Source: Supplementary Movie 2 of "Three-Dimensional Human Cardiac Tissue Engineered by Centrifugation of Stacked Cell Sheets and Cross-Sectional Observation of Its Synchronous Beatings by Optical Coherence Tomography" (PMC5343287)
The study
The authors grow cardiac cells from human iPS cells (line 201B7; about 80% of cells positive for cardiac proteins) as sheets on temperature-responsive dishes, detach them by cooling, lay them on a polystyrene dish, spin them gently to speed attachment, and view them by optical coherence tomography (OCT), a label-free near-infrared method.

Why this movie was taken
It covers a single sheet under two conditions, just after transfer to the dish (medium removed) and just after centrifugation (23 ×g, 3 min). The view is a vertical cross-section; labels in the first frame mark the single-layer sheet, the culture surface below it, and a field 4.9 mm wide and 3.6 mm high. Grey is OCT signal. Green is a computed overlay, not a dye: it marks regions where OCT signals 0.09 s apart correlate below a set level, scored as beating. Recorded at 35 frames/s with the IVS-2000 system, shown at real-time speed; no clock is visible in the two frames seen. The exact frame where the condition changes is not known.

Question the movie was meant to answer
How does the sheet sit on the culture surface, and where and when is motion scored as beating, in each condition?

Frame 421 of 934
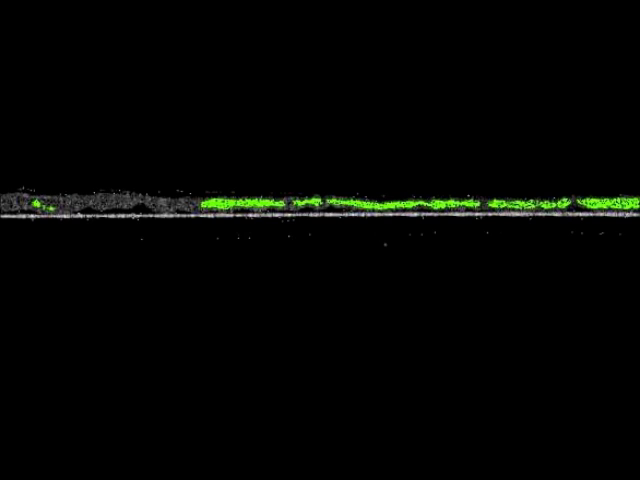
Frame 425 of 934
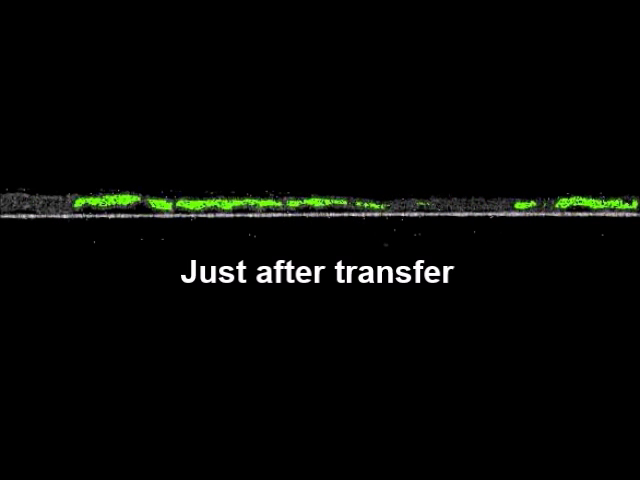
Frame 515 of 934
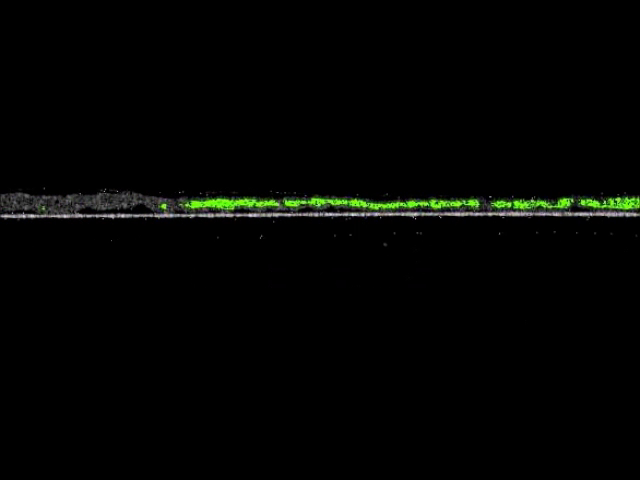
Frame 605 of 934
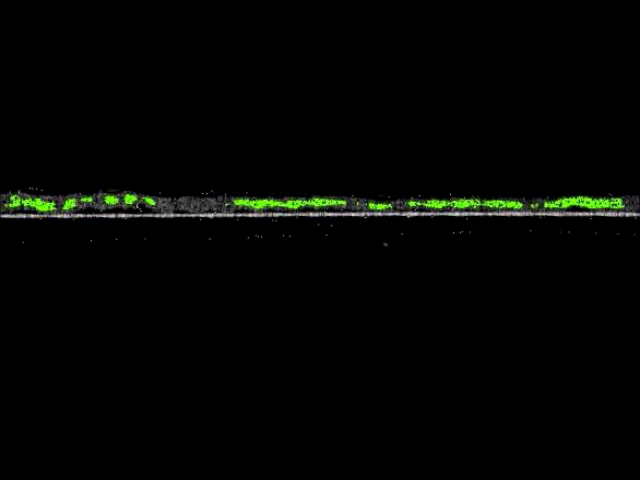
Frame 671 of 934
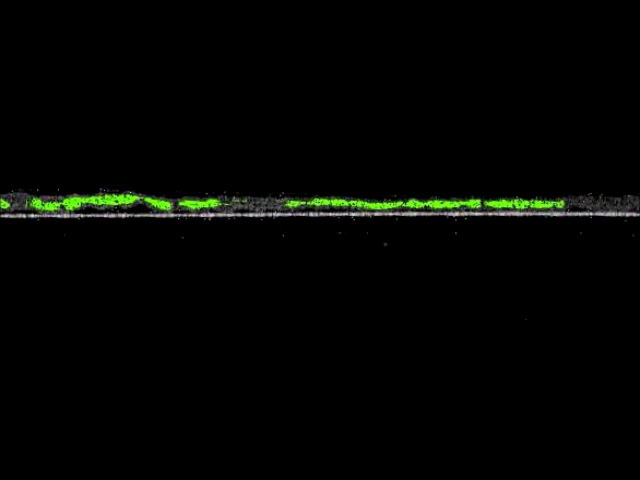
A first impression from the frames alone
Each beat crosses the sheet as a very slow, two-way sweep of motion. Seen: motion and then rest start at one site and spread to both ends over up to about 0.6 s, at roughly 0.4–0.7 cm/s, and this repeats each beat. The two directions rule out one sideways beam sweep. Known: paced human iPS-cardiomyocyte monolayers were reported at about 9–11 cm/s (PMC7844414), more than ten times faster. Inference: excitation may be poorly coupled after detachment, a circuitous path may be cut by the section, or the mechanical delay may vary along the sheet. The overlay does not show electrical timing.

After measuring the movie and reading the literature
Beats cross heart-cell sheets at millimetres per second
In one sheet of human heart cells just laid on a dish, every one of the 11 beats measured began as motion at one spot and crept outward at roughly 3–10 mm per second, both ways; the electrical signal behind it was not recorded.

Some tests could not be run: no voltage, calcium, pacing or pre-detachment OCT exists, so the cause of what follows is untested.

What is seen is clear. Just after transfer, motion in this one sheet begins about three-quarters of the way along and spreads both ways. The kymograph shows repeated chevrons with a 23.5-frame period. Tracking without an expected slope gives outward spread in 11 of 11 beats on the inner left arm at 0.76–1.01 cm/s, and 10 full-length right-arm tracks at 0.36–0.43 cm/s; three partial right-arm tracks were faster. Across whole arms the fits are 0.53 and 0.34 cm/s, about 14% lower if frames are 1/30 s apart. The overlay is thresholded, so I compared it with the height of the sheet's surface: spatial phase agrees in 25 of 32 blocks, permutation p 0.0002, while seven blocks disagree.

The first reader's limits need changing. Arched pockets are not spared, and the flattened sheet after centrifugation still sweeps at 0.51–0.63 cm/s in 12 of 13 tracks. The synchronised double layer gives 8 of 8 beats near 0.7 cm/s, and the five-layer tissue 0.4–0.9. Slow sweeps occur in 5 of 6 OCT conditions. Loose attachment is therefore not a sufficient explanation. In the sixth, the double layer before synchronisation, 4 of 5 fits are 3.6–5.3 cm/s and one is 1.05. This shows the overlay can display faster spread, but the fast part is patchy and may be an oblique arrival; the strong band there is slower.

I think slow conduction through immature, poorly coupled tissue is most likely, at about 60%. A smooth wave crossing obliquely would look faster, so obliquity cannot explain slowness (inference). Graded excitation-contraction delay is the main rival, since contraction order can differ from excitation order in such sheets. Re-entry is possible but needs an in-plane view.

The source paper already reports this transmission in Movie 2, shows sweeps in Figures 4b and 5, and defers velocity to later work; Figures 1–3 show only scheme or structure. The nearest paper, from the same group, shows the same overlay sweep in rat sheets. Stem-cell-derived values I opened are 3.5–23 cm/s. What remains new is a number and a two-way pattern: a modest extension of slow conduction in stem-cell heart tissue, from one sheet.

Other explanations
1. Mechanical or excitation-contraction delay graded along the sheet, with faster electrical spread (about 22%). For: contraction order can differ from excitation order in hiPSC sheets (PMC7511828). Against: delays up to 0.4–0.6 s, monotonic, in 5 of 6 OCT conditions. Untested.
2. Re-entry, with the section cutting a rotating wave (about 12% as main driver; may coexist). For: delay fills most of a cycle (21.3 of 23.5, 22.6 of 29, 35 of 41 frames) and timing is regular. Against: a focal start is simpler; one section cannot show a circuit.
3. Threshold artefact (about 4%). Against: surface phase agrees (25 of 32 blocks) and both start and end of motion shift. For: 7 of 32 blocks disagree.
4. Beam-sweep or frame-rate artefact (about 2%). Against: two directions in one series; a scan lasts at most about 0.03 s; 30 versus 35 frames/s changes speed by about 14%. The container rate was not readable.
5. Detachment, loose attachment or removed medium as specific cause: low. The sweep persists after centrifugation and in layered tissue 45–60 min later, but there is no pre-detachment OCT. Movie 1 (attached cells) looks nearly synchronous, with 89% of block motion in one mode. This goes against slowness before detachment if taken at face value, but its frame rate and scale are unknown.

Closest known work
Nearest: PMC5668641 (opened), same group, rat cardiac sheet just after transfer, same 90 ms overlay; transmission of green areas shown and read as action-potential spread. Differs: rat; no speed in the passages read.
PMC5343287 (opened, source): same sweep as 'transmission'; no speed.
PMC7844414 (opened): hiPSC monolayers 11.4 cm/s at 0.5 Hz, 9.1 at 1 Hz.
PMC5339708 (opened): hESC-cardiomyocytes about 3.5 cm/s at day 18 rising to 12 at day 28.
PMC4585316 (opened): mouse stem-cell cardiomyocyte strands 5.5 cm/s; simulated coupling cut 96–98%.
PMC7511828 (opened): hiPSC sheets 19–23 cm/s; contraction and excitation order can differ.
PMC4452796 (opened): rat re-entry with local delay up to 0.66 s/cm (about 1.5 cm/s), the lowest value found.
PMC7070090 (opened, keyword passages only; abstract): spontaneous re-entrant waves in hiPSC rings; no speed found.
PMC10487143 (opened): review, no matching value found.
Left as new: the number (about 0.3–1 cm/s) and the two-way pattern in this sheet. Ten searches of open papers cannot exclude an earlier report.

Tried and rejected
Rate dependence (slow-beating tissue conducting fast) was in my first draft as a contrast; dropped as a claim because the fast case is one preparation, patchy and layer-mixed, and one of its five fits is 1.05 cm/s. The lower layers in the five-layer movie beat slowly (41 frames) yet sweep at 0.32 cm/s, which also speaks against it.
My earlier matching of absolute surface lags in a check was wrong in form, since the time origin was arbitrary; replaced by the offset-free permutation test.
Windowed per-beat fits replaced by tracking without an expected slope.
Brightness centroid: too noisy. Whole-sheet line after centrifugation (0.96 cm/s): discarded, the middle has almost no green and phase unwrapping fails. The 10.5-frame period there is the second harmonic of 21. The 7.7 cm/s fit mixed two events. Movie 1 as pre-detachment control: unusable. Container rate from caption lengths (30/s) is inference only.

